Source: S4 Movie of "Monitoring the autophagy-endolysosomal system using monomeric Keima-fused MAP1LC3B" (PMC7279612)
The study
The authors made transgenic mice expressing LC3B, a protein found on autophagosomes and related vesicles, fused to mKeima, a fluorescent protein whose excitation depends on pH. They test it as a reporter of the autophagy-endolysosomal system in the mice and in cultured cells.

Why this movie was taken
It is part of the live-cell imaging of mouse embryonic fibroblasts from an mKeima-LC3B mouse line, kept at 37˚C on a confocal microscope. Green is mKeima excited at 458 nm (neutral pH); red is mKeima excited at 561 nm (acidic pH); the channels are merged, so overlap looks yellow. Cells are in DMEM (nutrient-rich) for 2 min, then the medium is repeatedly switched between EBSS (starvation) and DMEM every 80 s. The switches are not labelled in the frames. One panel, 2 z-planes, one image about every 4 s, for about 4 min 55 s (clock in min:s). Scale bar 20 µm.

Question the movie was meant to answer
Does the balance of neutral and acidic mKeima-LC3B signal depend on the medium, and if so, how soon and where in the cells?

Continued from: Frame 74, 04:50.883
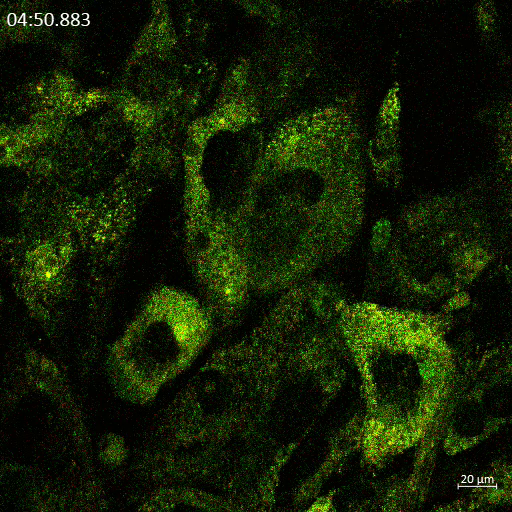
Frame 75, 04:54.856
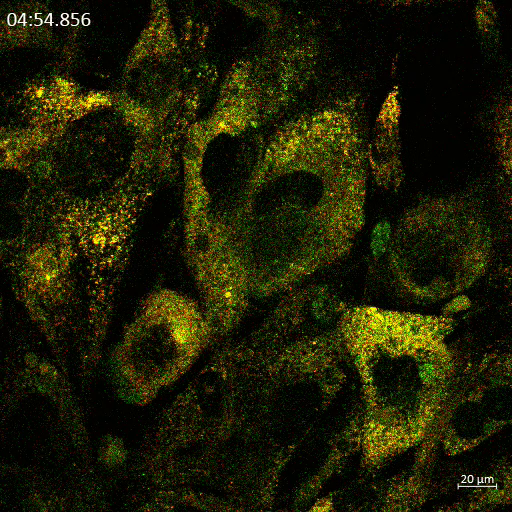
The fibroblasts now show a second acidic shift, about 15 s after the expected EBSS switch, so the response repeats with roughly its first timing. The balance is about 70% more acidic than 8 s ago and already some 10% beyond the first fed level, with the cell-free background back at its EBSS level. Both clusters flanking the large dark nucleus are back in place, and their puncta, overlapping to neutral-leaning in a similar slice at 04:46, now lean acidic. The spindle-shaped cell's tip turns most acidic. Diffuse reporter in the central, smaller and heavily loaded cells moves by much the same factor as the puncta.

The body beside the rounded cell, a patch beside the heavily loaded cell's nucleus and the smaller cell's lower edge still look more neutral than their surroundings, but each has moved toward acidic with the rest. They therefore probably differ in starting pH or reporter state rather than being shielded from the change.

The acidic signal, low through the DMEM step, has largely recovered, so bleaching did not cause its loss. One cycle of reversal plus this repeat points to medium-dependent pH change in the cytosol and probably in existing vesicles. Amino acid loss and lower bicarbonate remain unseparated, and the movie ends before this shift's persistence can be checked.

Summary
LC3B marks autophagosomes and related vesicles, and mKeima reports the pH around it. Through two minutes of DMEM, the fibroblasts held a nearly steady mix of neutral and acidic signal. Puncta reshuffled within juxtanuclear clusters, and basal load differed widely between cells.

Near 02:03 all cells first turned about 15% more neutral, probably an effect of medium withdrawal. From about 02:11 the balance swung acidic, reached roughly 40% above the fed level by about 02:35, and relaxed slightly by 03:15. After the expected DMEM return it stayed acidic until 03:27, then fell by 03:35 to below the starting level and held there, about 28% lower, to 04:38. A second acidic shift began near 04:51 and was clear by 04:55.

Puncta and diffuse reporter changed by nearly the same factor, and clusters kept their places. The likely process is a reversible change in cytosolic pH, with vesicle lumens possibly following. New autophagosome delivery would be too slow. Brief losses of puncta near each switch were focal shifts.

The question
Yes for dependence on medium, partly for cause. The balance is more acidic in expected EBSS and more neutral in DMEM, with one full cycle and the start of a repeat. Shifts appear about 10 s after each expected switch and are clear by 15 s. A cell-free background that dims in EBSS changes at the same moments, so most of that delay is probably fluid exchange, and the cells respond within seconds. Compare 02:03 with 02:47, 03:27 with 03:35 and 04:15, and 04:46 with 04:54. In the authors' companion movies, replacing DMEM with DMEM or EBSS with EBSS changed the field balance by only about 10%.

The shift involves puncta and diffuse cytoplasm alike, in all well-labelled cells including the heavily loaded one. Unlabelled switches, focal shifts and frames scanned during the change limit exact timing and any order between sites. The movie cannot separate amino acid loss from bicarbonate or pH effects, or measure autophagic flux. Starvation lowers lysosomal pH in fibroblasts by about 0.2 units when measured after an hour (PMC9385660), so that route is probably too slow to dominate. The second shift's persistence is unseen.

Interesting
First, diffuse reporter moved as much as the puncta, so part of what looks like vesicle acidification may be cytosolic pH read by LC3B outside lumens. In a companion movie, EBSS with chloroquine still produced a fast acidic shift before the signal turned neutral over minutes. I am fairly confident of the shared shift, less so of its cause. Pair a cytosolic pH sensor with a lysosomal one, use pH- and bicarbonate-matched EBSS with or without amino acids, and add bafilomycin before the switch.

Second, the cells were clearly more neutral at 04:15 than at 00:00. Neutral signal had recovered and acidic signal returned at 04:55, so bleaching is not the explanation. An alkaline overshoot after an acid load, or CO2 loss from the supplied DMEM, could be. I am confident of the change, not of its cause. Longer DMEM steps and recordings of medium pH would test this.

Third, the body beside the rounded cell and a patch beside the heavily loaded cell's nucleus look more neutral than their surroundings but moved with the medium. They may be aggregates, cell fragments or compartments rich in cytosol-facing reporter. Membrane, p62 and LAMP1 labelling, or electron microscopy, could identify them.

